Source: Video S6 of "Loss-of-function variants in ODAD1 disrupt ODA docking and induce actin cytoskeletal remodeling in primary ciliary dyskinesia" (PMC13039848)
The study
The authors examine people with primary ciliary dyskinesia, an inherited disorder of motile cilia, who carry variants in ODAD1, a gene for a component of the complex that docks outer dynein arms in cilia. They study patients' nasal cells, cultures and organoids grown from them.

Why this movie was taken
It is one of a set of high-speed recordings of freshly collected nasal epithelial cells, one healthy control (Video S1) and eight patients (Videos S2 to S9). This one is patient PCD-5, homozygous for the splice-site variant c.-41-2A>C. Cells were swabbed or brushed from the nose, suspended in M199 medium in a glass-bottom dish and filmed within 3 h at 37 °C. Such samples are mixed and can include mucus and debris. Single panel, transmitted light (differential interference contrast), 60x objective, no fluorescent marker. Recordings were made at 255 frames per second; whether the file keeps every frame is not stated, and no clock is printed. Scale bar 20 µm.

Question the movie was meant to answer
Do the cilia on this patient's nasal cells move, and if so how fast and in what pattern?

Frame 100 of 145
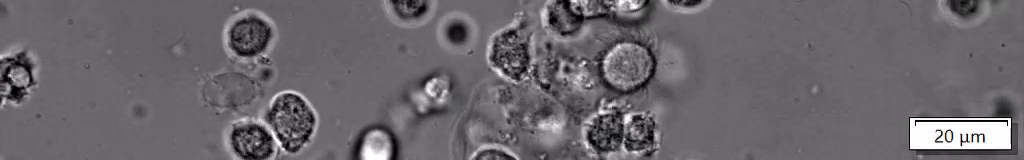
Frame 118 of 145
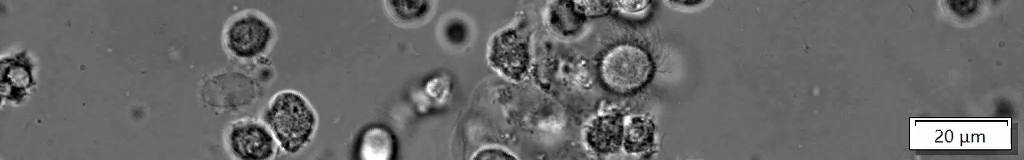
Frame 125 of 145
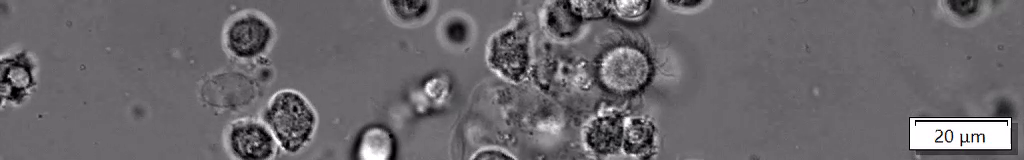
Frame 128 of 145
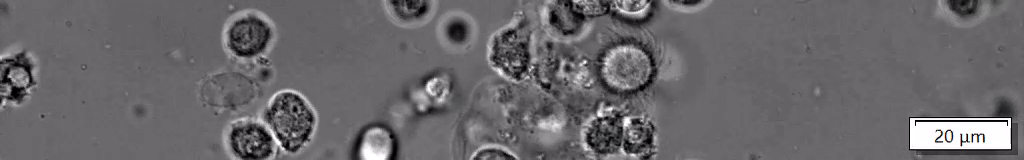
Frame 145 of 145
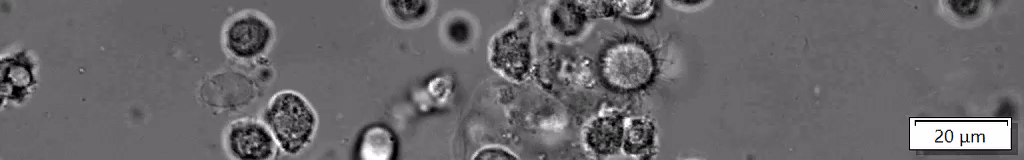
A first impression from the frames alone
A wide stroke with separate sweep and return persists despite a homozygous ODAD1 splice-acceptor variant. The crown shafts straighten, sweep low toward the mucus by 121, rise as arches at 123 to 124, curl at 125 and shorten upright by 127. The lean recurs at 128 and 137. Established knowledge: ODAD1 helps dock outer dynein arms, and its loss usually leaves cilia largely immotile. Inference: because c.-41-2A>C lies before the coding sequence, a cryptic acceptor in the 5' UTR, or leaky normal splicing, could leave the reading frame intact and reduce only the amount of ODAD1. Some outer arms would then stay docked, perhaps only along part of the axoneme. Inner arms alone are the main alternative.

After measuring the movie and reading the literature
Patient's nasal cilia still beat; stroke shape unproven
Cilia on one nasal cell from this patient bend back and forth irregularly despite an ODAD1 splice variant, but a distinct sweep-and-return stroke was not detected, and the paper already plots this residual beating and reports that the variant removes ODAD1 and, in cultured cells, the outer dynein arms.

The key test for this finding came out against its title. A stroke with separate sweep and return should have unequal halves. On this cell the two halves are equal within a large spread (5.83±3.13 and 5.82±2.66 frames, n=12 and 11), whereas the same measure finds a clear inequality in a healthy control tuft (5.87±0.53 v 4.60±0.49, n=47 each), though not in the control's larger crown. Base-to-tip delay was not detected either. The cell rolls toward an end-on view, so a shaft that 'shortens' may be pointing at the lens. The waveform claim is unproven rather than excluded.

What is there is movement. On the one ciliated cell resolved in this movie, shafts lean, straighten and arch throughout, far above still regions. The rhythm is modest: 8 of 13 crown sectors exceed the null for an 8-10-frame cycle, some prefer about 20 frames, and debris stuck to the cell keeps the cycle more regularly than the cilia, with much smaller swings. Part of the motion may therefore be shared shaking. At 255 fps the cycle would be near 30 Hz, well above the paper's values, so the file is probably thinned.

Other nasal samples also move, in 3 of 3 patient movies opened, but none with the broad lean. A same-genotype culture is almost still (0 of 702 boxes above threshold, a few faint spots), as the paper plots for cultures and organoids.

The reader's molecular guess was half right. The paper shows a 19-nucleotide deletion upstream of the annotated start. But the same variant is coding in another transcript, RNA is nearly absent, full-length protein is undetectable in culture, and cultured cilia lack outer arms while keeping inner arms. Leftover docking is therefore unlikely, though PCD-5's own arms were never examined.

I favour residual, inner-arm-driven beating; the motor is inferred, not seen, and immobile cultures with the same inner arms count against a simple version. The authors prefer loaded or stimulated residual motion, which the shaking debris partly supports.

This is not new. Fig. 2b-d already draws and plots PCD-5's beating, and PMC10651219 described residual coordinated beating in a carrier of this variant with a second allele. What remains is why fresh cells move and cultured ones do not; staining the very cells filmed would test it. Low score: real movement, unproven stroke, already plotted.

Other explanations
1. Passive or loaded motion, the authors' own account ('cilia sliding under load', partially differentiated or mechanically stimulated cilia): about 18% as the main cause. For: debris shares the rhythm and is more regular than the crown; moving neighbour. Against: shafts swing several times more than the debris.
2. Residual ODAD1 with a few docked outer arms (the reader's idea): about 13%. For: the paper's Sanger trace shows loss of the first 19 nt of exon 2, upstream of the NM_144577 start, so that frame is intact; a compound heterozygote with this variant kept some arms. Against: near-zero RNA, no full-length protein in culture, no ODA density. The variant is also c.71-2A>C on NM_001364171.2, inside the coding sequence, where 19 nt shifts the frame (inference). Missing test: ODAD1/DNAH5 staining on PCD-5 cells filmed beating; it cannot be run here.
3. All motion an artefact of sampling, drift or focus: about 4%. Distant null boxes stay still.

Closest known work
Nearest outside the source: PMC10651219 (opened). Same variant (c.71-2A>C) compound with c.598-2A>C: cilia not completely immobile, appeared coordinated, CBF 0.78 Hz, some ODAs kept, partial function proposed. Differs: here homozygous; that paper attributes residual function to the other allele's products and could not determine how c.71-2A>C splices. PMC8835943 (opened): homozygous c.1502+5G>A, truncated ODAD1, partial ODA, near-normal waveform at 6.1 Hz; cites earlier ODAD1 patients as mostly immotile with a few stiff dyskinetic cilia. PMC5349678 (not opened, opening lines only): a Chlamydomonas docking-complex mutant without ODA still swims slowly and jerkily. PMC13039848 (source, opened) plots this patient's residual beating. Left as new: nothing established; only the unexplained contrast between fresh and cultured cells, which the source itself notes.

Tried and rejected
Sector cross-correlation flow gave drift-dominated periods of 16-72 frames and unstable skew. Ridge tracking hops shafts, so only its rough amplitude and period are used. Base-tip orientation lag: inconsistent sign, mostly within the shuffled 95% level. My earlier wording 'rhythmic' was narrowed after only 8 of 13 sectors passed the null and attached debris proved more regular. Absolute beat frequency rejected: file timing inconsistent with 255 fps.

